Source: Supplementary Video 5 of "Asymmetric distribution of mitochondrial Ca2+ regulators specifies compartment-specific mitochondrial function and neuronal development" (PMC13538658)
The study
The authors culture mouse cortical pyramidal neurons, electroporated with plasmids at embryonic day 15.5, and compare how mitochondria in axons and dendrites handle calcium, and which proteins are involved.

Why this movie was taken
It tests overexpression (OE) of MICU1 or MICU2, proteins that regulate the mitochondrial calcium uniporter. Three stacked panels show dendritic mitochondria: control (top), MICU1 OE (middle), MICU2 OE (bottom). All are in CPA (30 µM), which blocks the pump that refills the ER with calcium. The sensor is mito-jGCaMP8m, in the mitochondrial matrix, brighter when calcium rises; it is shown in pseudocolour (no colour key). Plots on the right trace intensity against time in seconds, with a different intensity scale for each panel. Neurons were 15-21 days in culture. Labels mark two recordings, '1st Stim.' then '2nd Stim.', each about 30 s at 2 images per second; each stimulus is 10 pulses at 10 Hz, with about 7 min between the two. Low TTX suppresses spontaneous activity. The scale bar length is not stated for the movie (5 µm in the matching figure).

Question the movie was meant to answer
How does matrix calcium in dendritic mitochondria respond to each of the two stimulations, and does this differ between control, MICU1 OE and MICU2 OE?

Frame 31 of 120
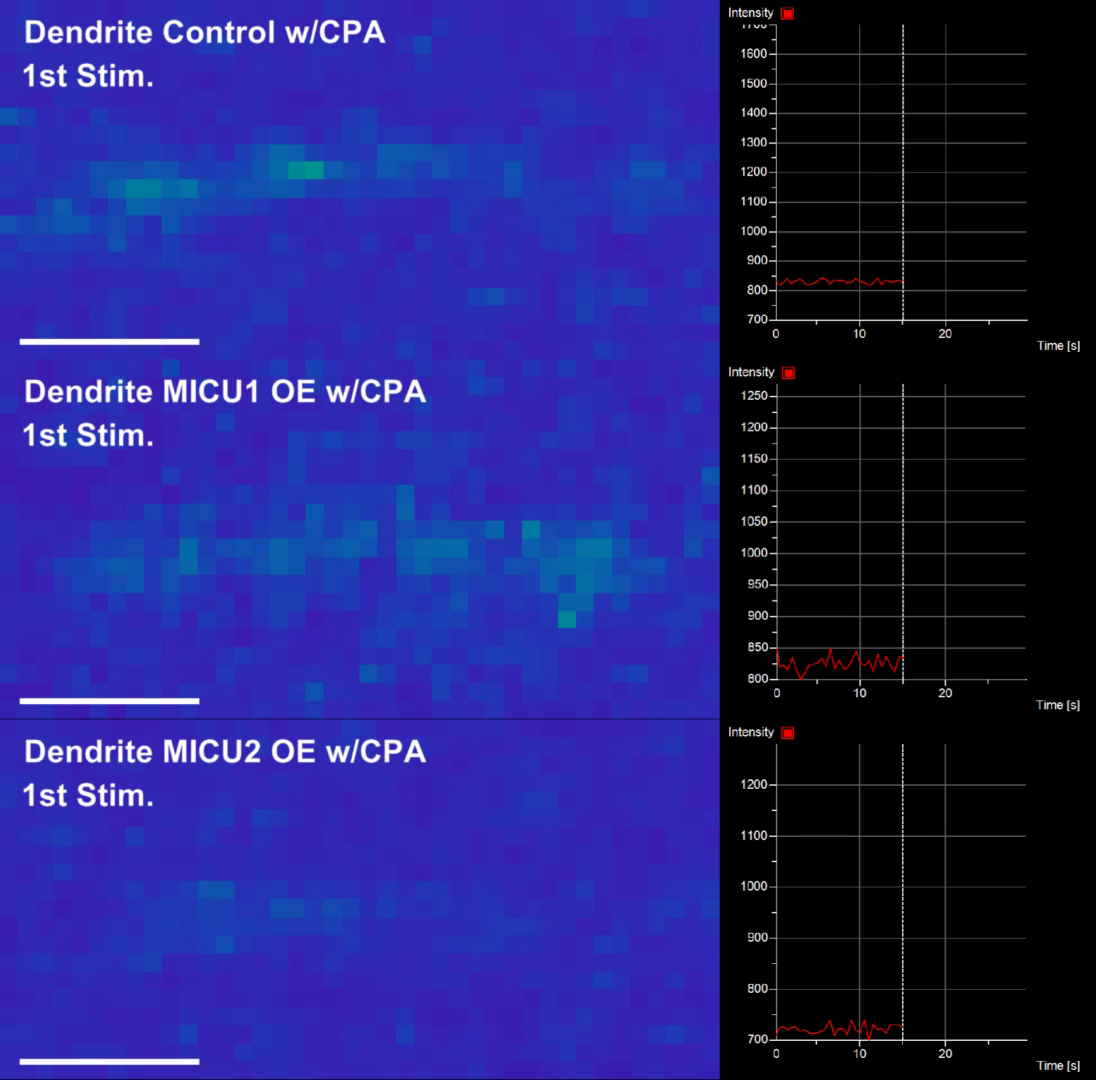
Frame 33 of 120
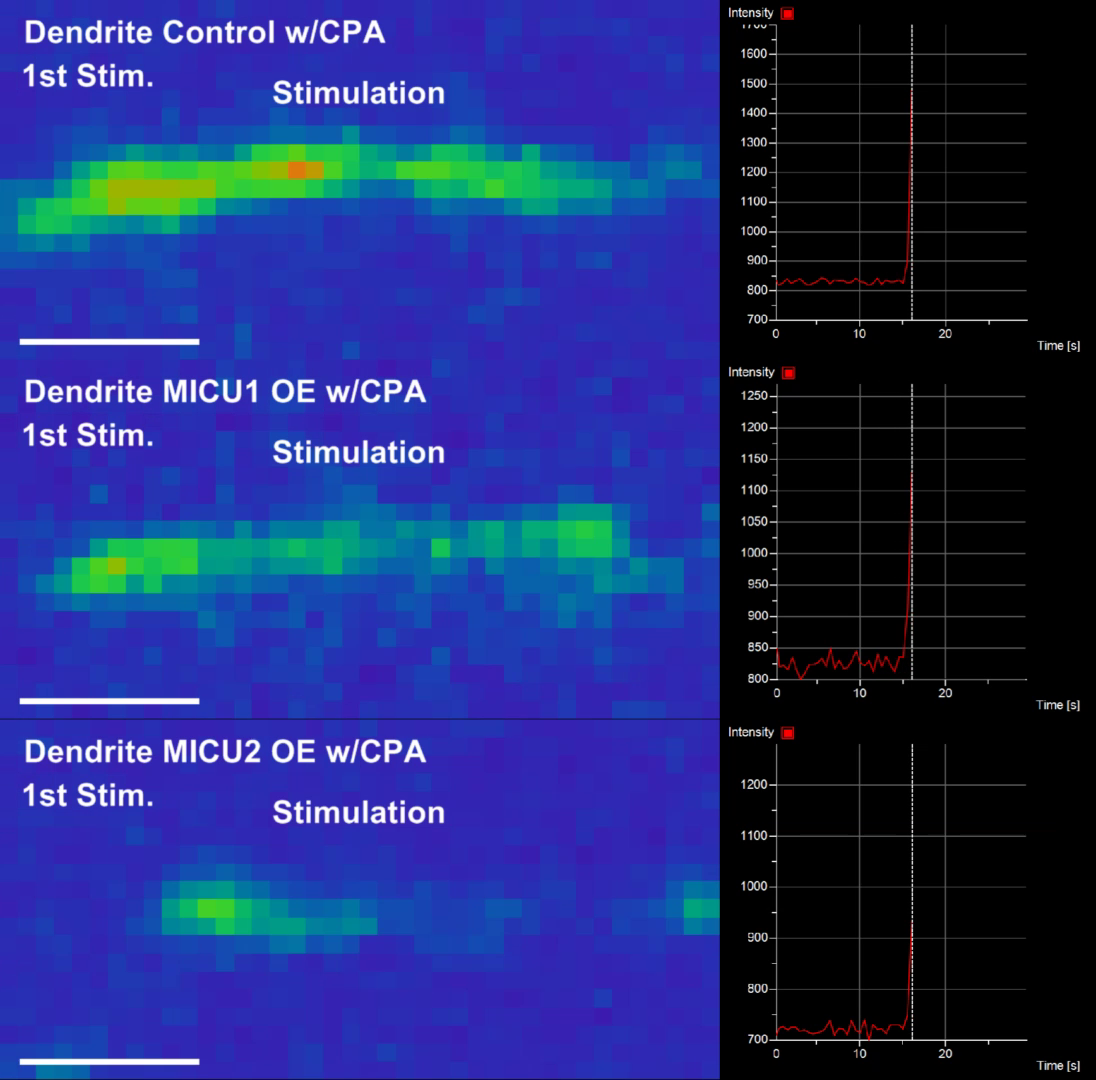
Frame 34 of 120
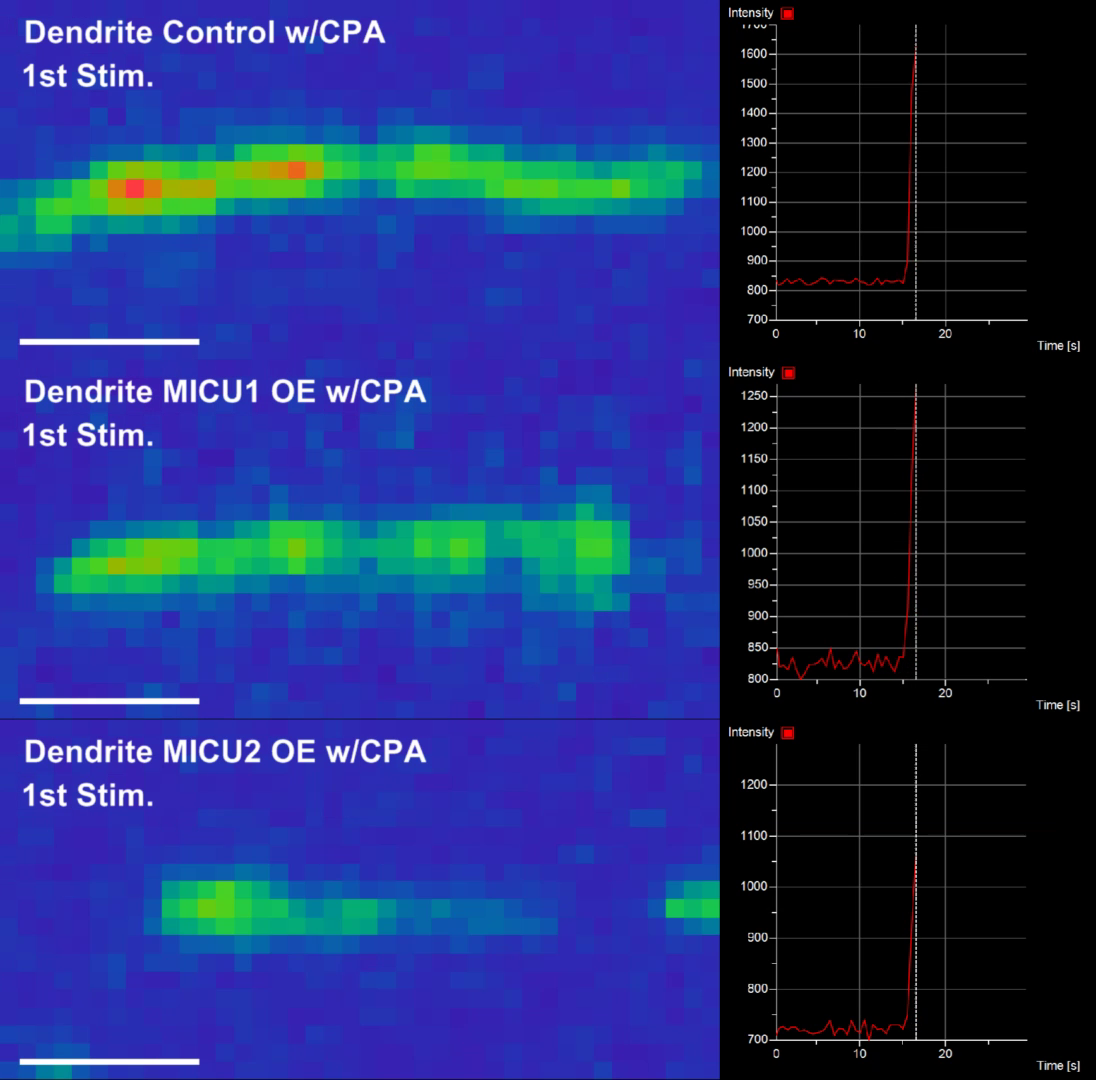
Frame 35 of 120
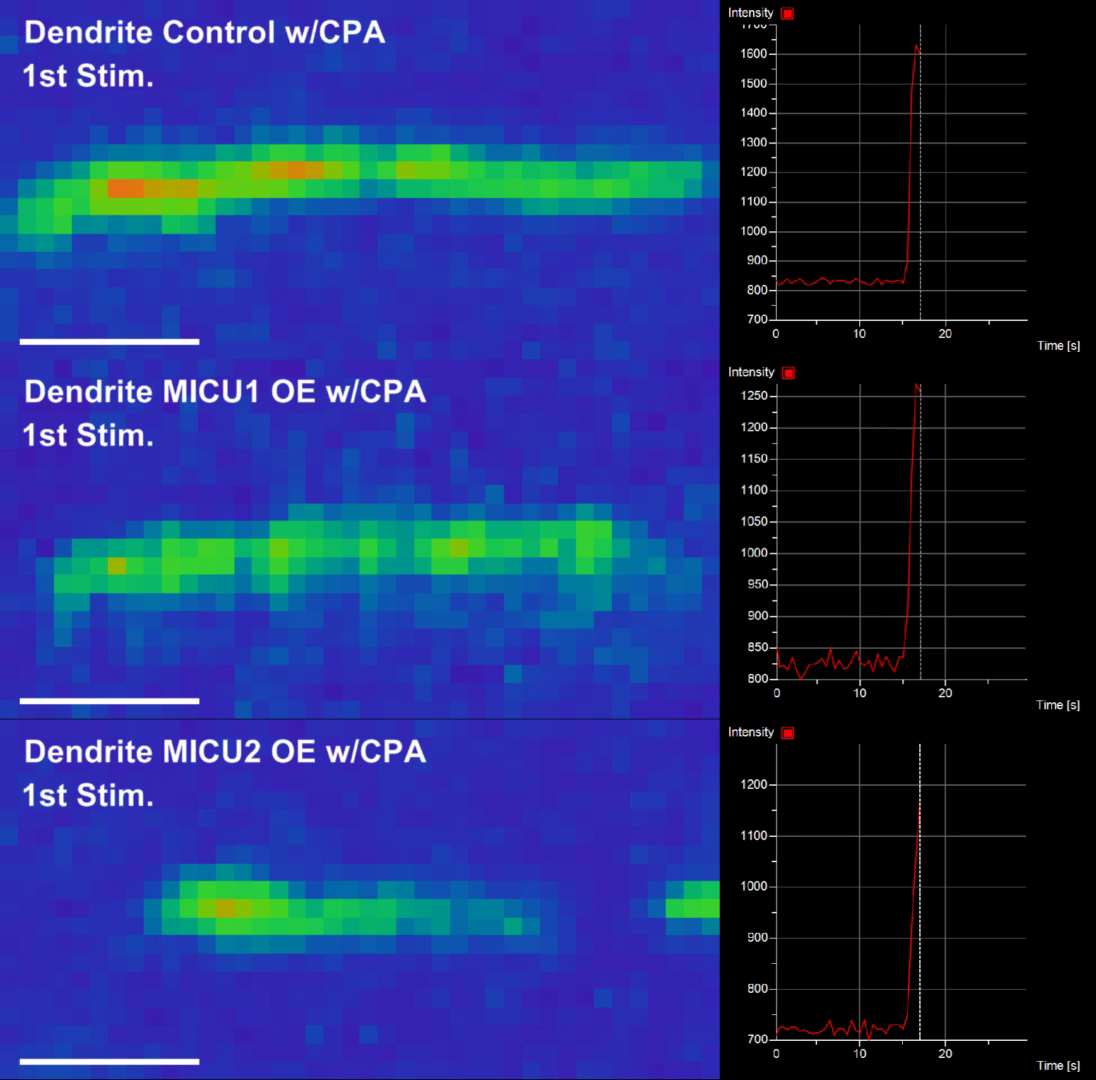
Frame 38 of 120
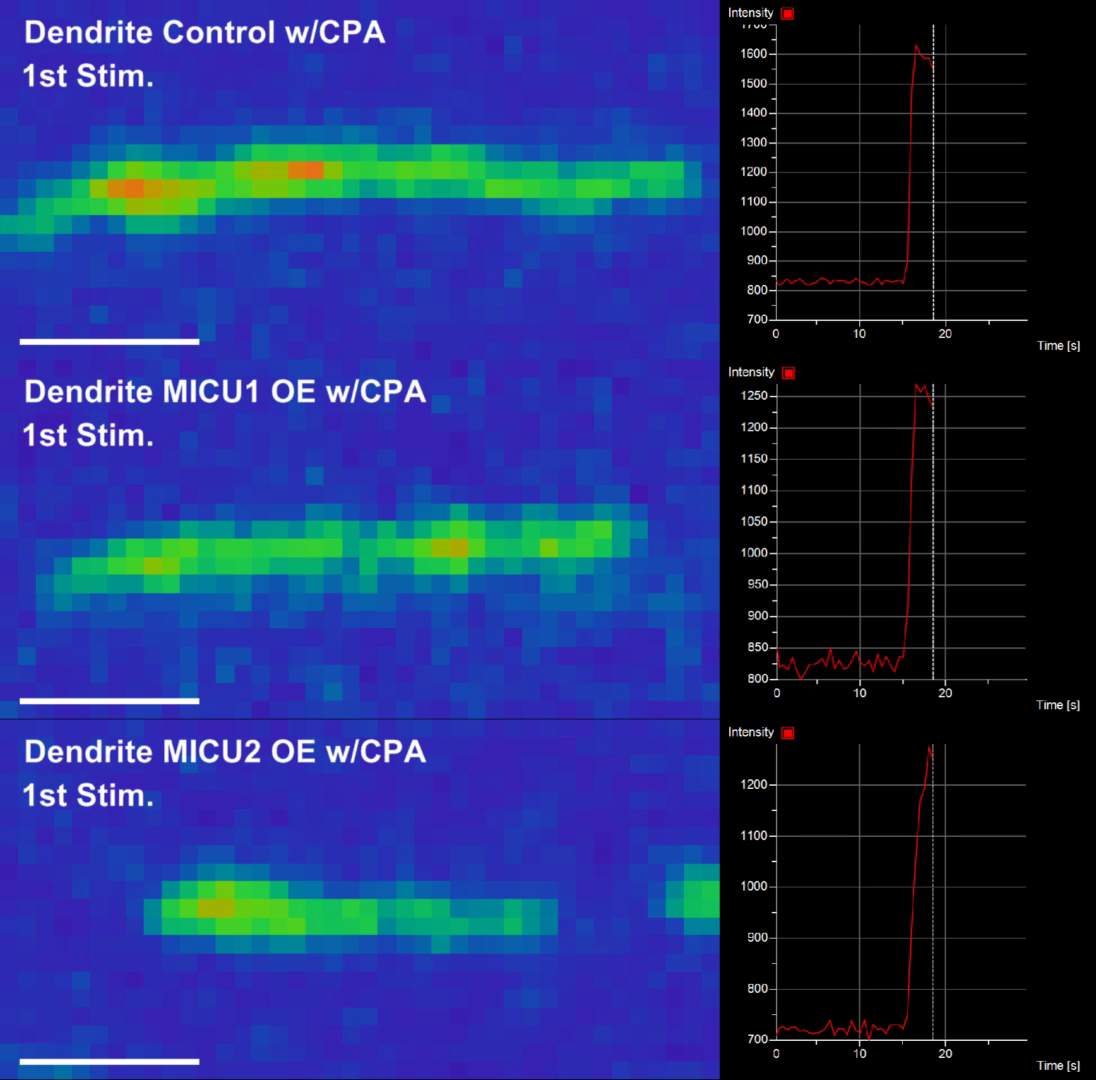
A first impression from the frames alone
The second train seems to lose opposite parts of uptake: MICU1 OE keeps the rise during the train, MICU2 OE keeps the rise after it. Seen: MICU1 OE gains about 300 units by 16 s in both trains. It then adds about 140 more after the first train but almost nothing after the second (about 1210, then about 1215). MICU2 OE gains about 210 by 16 s in the first train but only about 25 in the second, while its later gain is largely kept (about 340, then about 265). Peak amplitude alone hides this. Inference: dendritic uptake may have a fast component tied to spikes and a slower one lasting beyond them, and the two proteins may preserve different ones. MICU1 could help the uniporter use the brief rise, whereas with MICU2 uptake may need a build-up. Slower local cytosolic calcium in the MICU2 OE dendrite could give the same pattern. There is one dendrite per condition and only two samples per second.

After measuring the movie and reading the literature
Apparent split in calcium uptake mostly reflects timing
In one dendrite each, the two overexpressed proteins seem to lose opposite parts of the mitochondrial calcium rise on a second stimulus, but a shift in timing plus a smaller response gives nearly the same numbers, and what causes the shift is untested.

Mitochondria in these dendrites normally fill with calcium that leaves the ER. With CPA present the first train empties the ER, and the second tests uptake without it. The control dendrite then fails, while the MICU1 and MICU2 overexpression dendrites (one each) still respond. The reader suggested that the two proteins rescue different parts of the rise, early for MICU1 and late for MICU2.

The tests that would decide this cannot be run here: a recorded stimulus trigger, faster imaging, cytosolic calcium in the same dendrite, and more dendrites.

The numbers are there. By the 16 s sample MICU1 gains 324 then 130 more on the first train, and 248 then 30 on the second. MICU2 gains 218 then 343, and 13 then 291. Baseline noise is 3-12 units. MICU1's early gain is not fully kept, and its baseline has risen by about 90.

The split rests on one sample on the steepest part of the rise, with images 0.5 s apart and a train of about 0.9 s. Scaling the first MICU2 trace to the second peak and delaying it by 0.5 s predicts 5 early and 297 late, against 13 and 290 observed. MICU1 is less clear: its split needs an advance of 0.3-0.4 s, while a free fit gives only 0.08 s.

An untreated dendrite in Video 3 weakens the two-component reading. At the same sample it stands at 25% of maximum on the first train and 95% on the second, a shift of -0.46 s. A jump in the MICU1 direction therefore needs neither protein nor CPA, though this is one dendrite.

The cause of the shifts is open. Large shifts appear in 2 of 3 dendrites with two responses but 0 of 4 axons. Random timing between stimulator and camera should affect axons too, so this counts against a purely instrumental cause. In MICU2 the neighbouring mitochondrion is late as well, pointing to something shared by the dendrite. A small foot at 15.5-16 s, and a crest that may shift less than the onset, hint at real latency. A gate that waits for calcium to build up, or late spiking, would both fit. The label cannot decide, as it marks the same frames in every panel.

The paper reports peak sizes, with MICU1 rescuing more than MICU2. I found no timing analysis in the parts read; the Fig. 4 image was unavailable. The nearest paper opened reports mitochondrial lag in the soma without MICU changes.

I judge the opposite-component reading unsupported: the split comes mainly from a fixed cut applied to shifted traces. The late MICU2 start is a one-dendrite lead.

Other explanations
1. True latency of ER-independent uptake in the MICU2 OE dendrite, a gate opening only after calcium builds up (about 15%). FOR: foot, smaller crest shift, 0 of 4 axons jittering; MICU1/2 are held to set a threshold. AGAINST: 1 dendrite; the one MICU2 OE axon is not late (-0.10 s, -0.24 to 0.03); an untreated dendrite shifts nearly as much, in the other direction.
2. Later spiking or slower cytosolic calcium on train 2 in that dendrite. This is one of the causes included within the best explanation. FOR: the neighbouring mitochondrion is late; shifts are seen in dendrites (2 of 3), not axons (0 of 4). AGAINST: cytosolic peaks under CPA do not differ between trains (n=20), but those are peaks, not labelled as OE neurons, without time courses.
3. Two uptake components preserved separately by MICU1 and MICU2 (about 5%). FOR: the split numbers, and MICU1's weak fit to shift alone. AGAINST: n=1 each; the untreated dendrite shows the MICU1 side.
4. Static sensor nonlinearity as sole cause of the MICU2 delay: disfavoured, since similar first-train levels give different second-train levels on rise and decay (hue 0.164 to 0.047; 0.165 to 0.092). In MICU1, compression with the raised baseline remains possible.
5. Noise, label error or repeated frames as sole cause: noise is excluded for MICU2 (about 200 units of early-gain change against SD 3.5); no near-identical consecutive frames were found. A label error cannot be tested beyond its shared frames.

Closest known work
Nearest opened: PMC9440007 (passages). In pyramidal neurons cytosolic calcium reaches half peak before mitochondrial calcium in the soma (p=0.005) but not the apical dendrite (p=0.23); the authors link the lag to an MCU threshold controlled by MICU1/2. Same: a mitochondrial lag after spiking. Differs: no MICU manipulation, 50 Hz 4 s trains, no CPA two-train design. Left as new, if real: a later start of the second response in 1 MICU2 OE dendrite.
- PMC13538658 (source, opened): same dendrites, peak loss only in what I read.
- PMC3567112 (opened, passages): silencing MICU1 or MICU2 in liver slows uptake; MICU1 overexpression raises MICU2. Differs: isolated liver mitochondria, no spike timing.
- PMC7349584 (opened, passages): MCU model for WT and MICU1/MICU2 knockout; no neuronal onset delay in the passages read.
- PMC7055370, PMC7434445 (abstracts only): MICU1-MICU2 gatekeeping; structural, not temporal.

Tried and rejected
- Centroid digitising of the plots alone: blurred at the steep samples, so per-frame pixels were used.
- Static sensor nonlinearity for the MICU2 delay: rise and decay do not share one curve.
- Zero-delay scaling for MICU2: rms 44.6 against 11.8. For MICU1 it is not rejected (17.9 against 15.5).
- Local spread within the MICU2 mitochondrion: delays 0.24-0.70 s by region, noisy, all positive.
- My first report leaned on instrument phase; 0 of 4 axons shifting weakens that, so the cause is now left open.
- Video 2's CPA axon and Video 4's control axon give nearly identical traces and appear to be one recording, counted once.

